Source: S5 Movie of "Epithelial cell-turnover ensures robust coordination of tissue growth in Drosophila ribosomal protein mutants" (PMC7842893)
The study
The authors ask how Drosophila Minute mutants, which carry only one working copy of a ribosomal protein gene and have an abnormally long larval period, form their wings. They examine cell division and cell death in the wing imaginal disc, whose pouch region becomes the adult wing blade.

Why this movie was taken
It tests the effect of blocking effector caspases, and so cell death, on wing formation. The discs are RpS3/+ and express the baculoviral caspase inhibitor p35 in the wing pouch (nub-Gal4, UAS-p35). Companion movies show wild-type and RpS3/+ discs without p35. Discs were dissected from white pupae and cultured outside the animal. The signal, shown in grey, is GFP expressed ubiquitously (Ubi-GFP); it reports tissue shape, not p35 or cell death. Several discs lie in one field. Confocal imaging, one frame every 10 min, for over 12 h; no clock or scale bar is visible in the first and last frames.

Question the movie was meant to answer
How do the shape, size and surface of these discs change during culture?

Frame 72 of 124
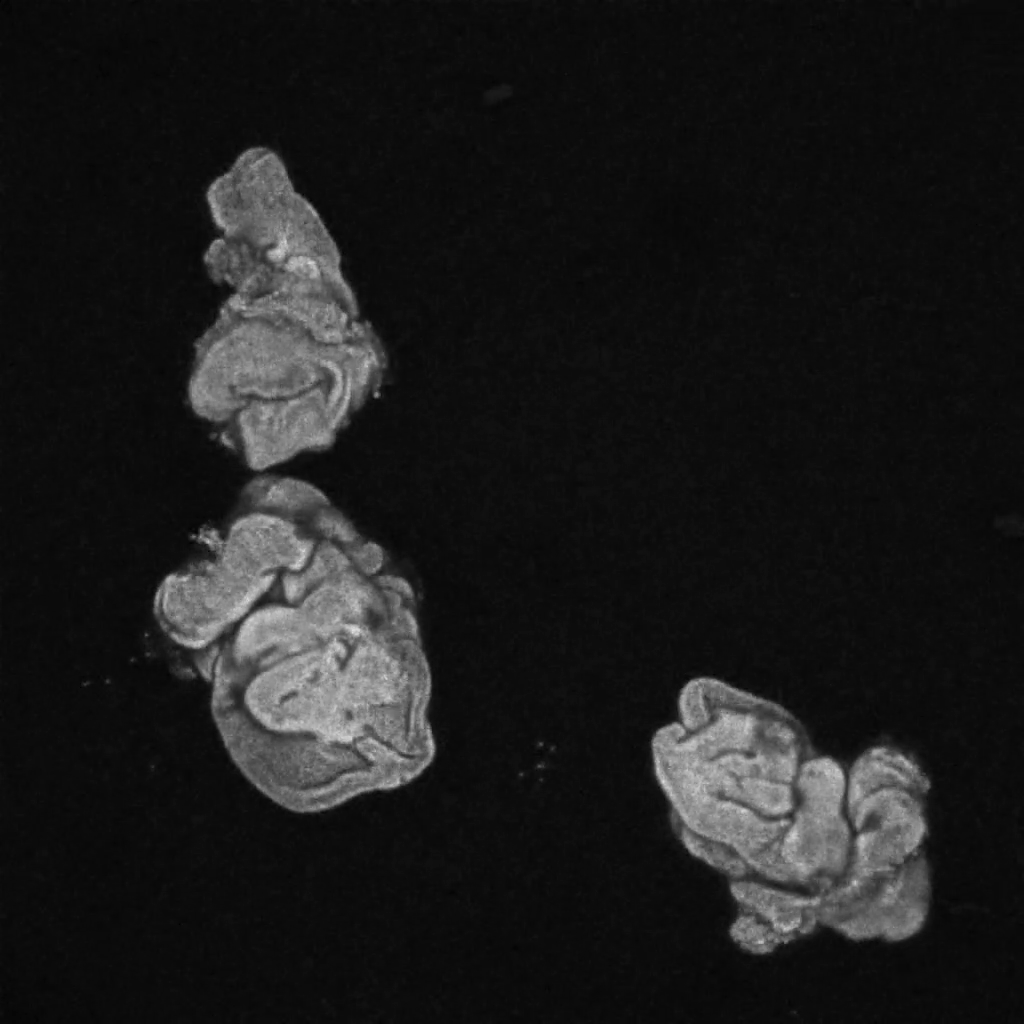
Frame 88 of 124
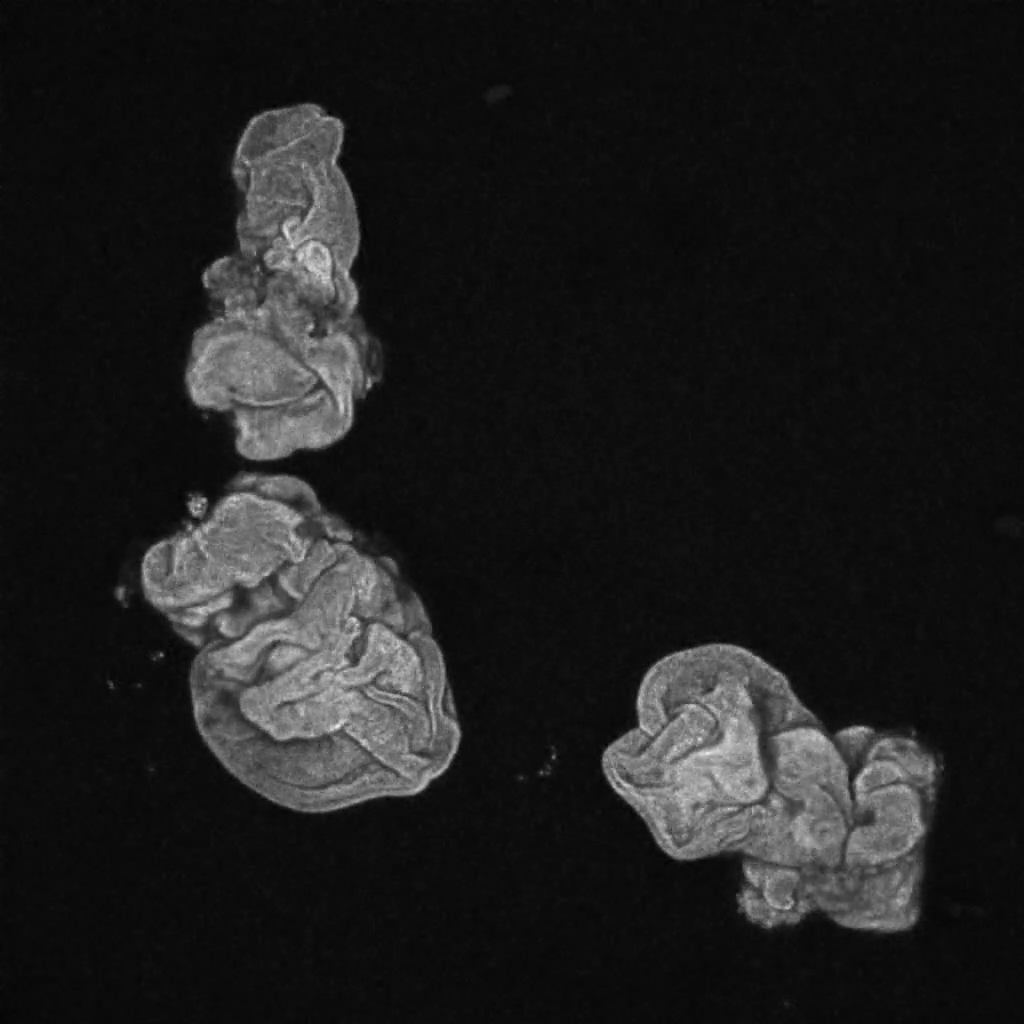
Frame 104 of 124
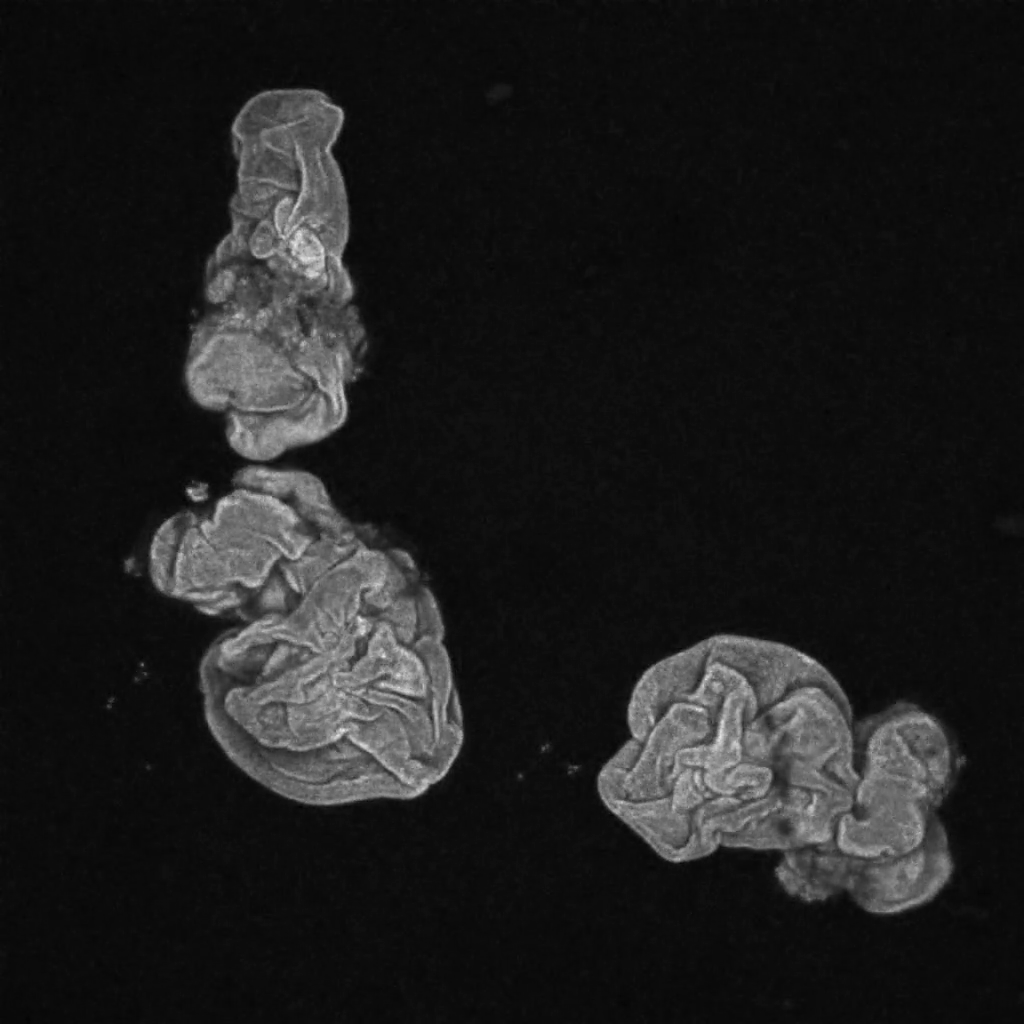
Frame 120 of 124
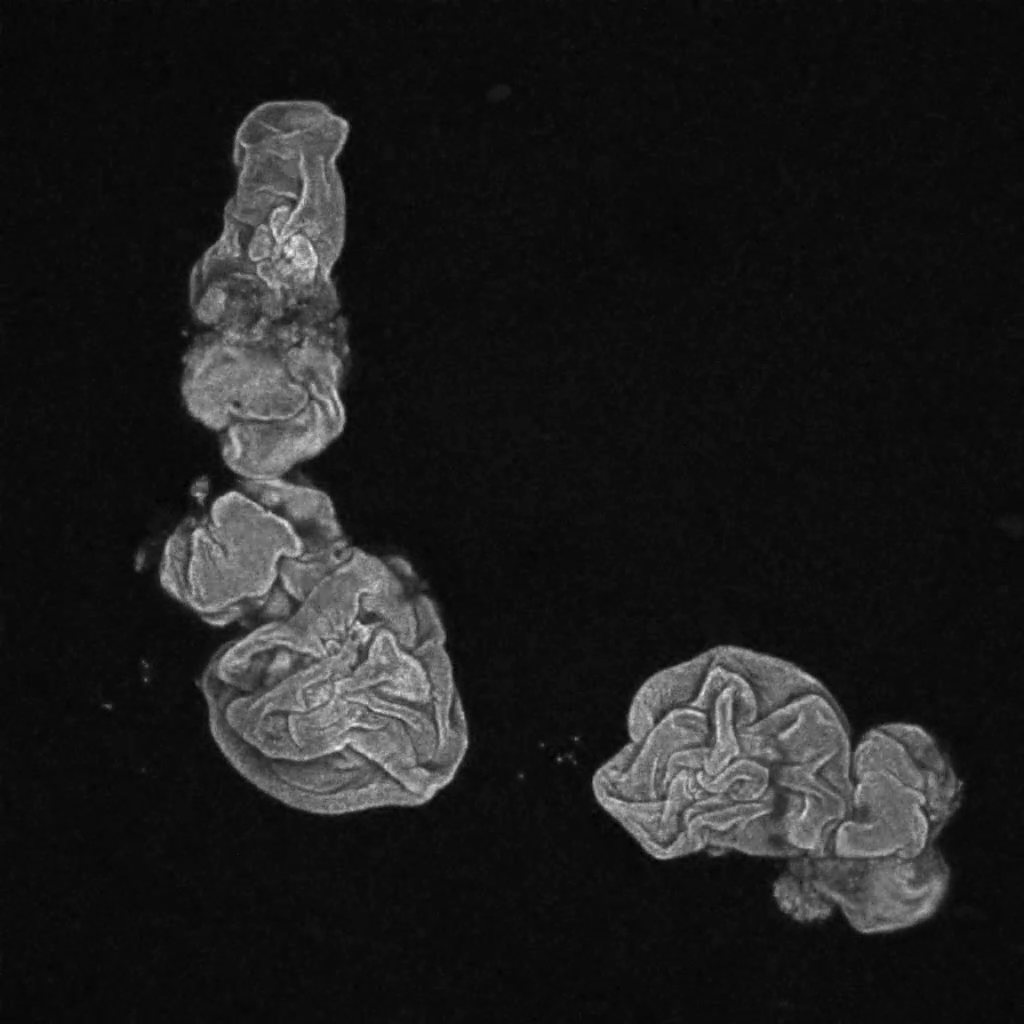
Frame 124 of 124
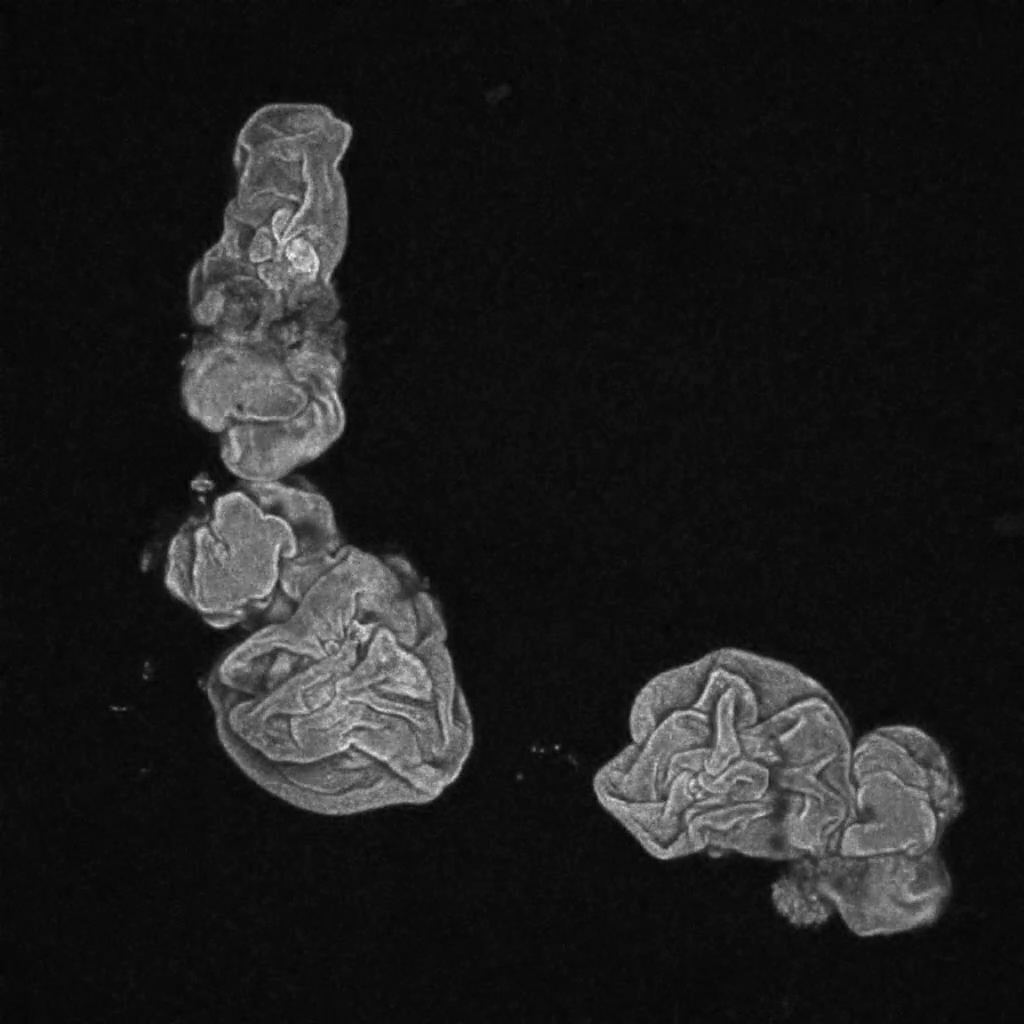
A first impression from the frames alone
Each creased pouch separates into a smooth, dimmer crescent and a brighter, densely pleated centre. Frames: in the most advanced disc a smooth crescent lines the distal edge while pleats multiply centrally. In the long-notum disc a curled rim swells into a smooth arch beside a pleated ridge. Uniform excess tissue should wrinkle everywhere. Inference: the two zones may be the two wing surfaces, or pouch and distal hinge, expanding by different amounts so that one buckles against the other. The pattern would then be an area mismatch between joined sheets more than simple overgrowth. The dimmer crescent may be thinner, or may simply lie deeper.

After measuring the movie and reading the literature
Dim rim beside crumpled centre in fly wings
Two of three fly wing discs protected from cell death ended as crumpled wings with a dimmer rim beside a brighter, folded centre; in one of them this division already existed just after the tissue broke out of its sac, but whether it reflects the wing's two surfaces could not be tested.

During metamorphosis the wing pouch turns out of its sac and its two surfaces meet to form a blade. In this single movie of RpS3/+ discs with pouch cell death blocked, 2 of 3 discs end as crumpled blades with a dim rim beside a brighter pleated centre. The first reader suggested that two joined surfaces expand unequally.

What could not be tested comes first. No surface marker, depth series or cell height is available. My attempt to track the early pouch to the late zones failed: only 3 of 52 and 11 of 46 points survived a round trip, because the tissue jumps at frames 51-53.

The brightness difference is real in both discs: 0.62-0.72 in the left, 0.66-0.86 in the right. The rim is not defocused; its edge is as sharp as the pleated edge. The pleat difference is weaker. It is small in the left disc, 0.54 versus 0.64 at the end, and appears only from frame 109 in the right, ending at 0.45 versus 0.75. At the strictest threshold it almost disappears in both, 0.12 versus 0.13 and 0.14 versus 0.17.

The division is older than frame 71. In the left disc, 31 of 43 well-tracked points from the smooth area at frame 56 reach the rim, and 55 of 62 from the creased oval reach the centre. Separately, both creased pouches are unevenly folded before eversion (0.10 versus 0.64; 0.12 versus 0.49). Whether these are the same regions is inference. Against simple inheritance, left central creasing is lower just after eversion (0.35) and then rises again.

None of the five control discs has a densely pleated blade. Dimming is not special to p35, since 2 of 2 measured control blades dim relative to the body, and 1 of 3 RpS3/+ discs shows a rim strip beside a dim face. Normal wings flatten as they expand (PMC6035286), which fits, though height was not measured here.

My reading, at about 50%, is an unevenly overgrown pouch everting into a crumpled blade whose less folded part or far side shows as a rim. Depth and overlap alone (25%) and surface mismatch (20%) remain open.

The source paper reports the overgrowth and failed apposition and marks the wrinkles in what appears to be the right disc (S2H Fig). Differential growth as a cause of disc folds is known (PMC6838681). What is left is a regional detail in two discs.

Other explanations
1. Two wing surfaces of unequal area, one buckling against the other (first reader): about 20%. For: a sharp boundary, and in 1 of 2 discs creasing rises only in the centre (0.41 to 0.75, arch about 0.45-0.50). Against: in the other disc rim and centre rise together (0.26 to 0.54; 0.35 to 0.64), and the right-disc contrast nearly vanishes at the strictest threshold. Surface identity untested.
2. Depth or overlap only, one uniformly wrinkled sheet with a deeper, dimmer rim: about 25%. For: the centre lies over the rim, depth attenuates light, and strict-threshold creasing is nearly equal late. Against: rim edges are as sharp as pleated edges; the right arch shows few internal pleats by eye.
3. Basal matrix retained locally, folding the apical side, as with Timp in PMC6035286: about 5%. Untested here.

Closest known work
Nearest: PMC7842893 (opened; source), same disc and wrinkles, overgrowth and failed surface apposition already stated. What is left: the regional description only, in 2 discs.
PMC6838681 (opened at passages): differential planar growth positions wing-disc folds and predicts overgrowth-clone shape; larval, no p35.
PMC6035286 (opened at passages): columnar-to-cuboidal flattening expands the everting wing; Timp gives a folded wing. No Minute or p35.
PMC11637009 (opened at passages): in-plane strain patterns drive eversion; a model strain gradient can wrinkle a cap's periphery. No overgrowth.
PMC12159887 (opened at searched words): mentions undead cells in Minute turnover; no match for eversion, wrinkles or blisters.
PMC4072764 (abstract opening only): blisters from failed integrin-mediated apposition.

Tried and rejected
Ridge measure with uneroded outlines, replaced by eroded masks and a threshold sweep, which weakened the pleat claim. Edge widths first returned NaN, fixed with a blur control: simple defocus rejected. Dimness as p35-specific: rejected, control blades dim too. A first tracking script returned nothing; the second worked after f56 and failed across f51-53, so my earlier claim that the folded part is inherited from the pre-eversion pouch is withdrawn as a finding and kept as inference. The third p35 disc was viewed twice and not scored. Literature searches for a surface-area mismatch in p35 wings found none; they match titles and abstracts only.

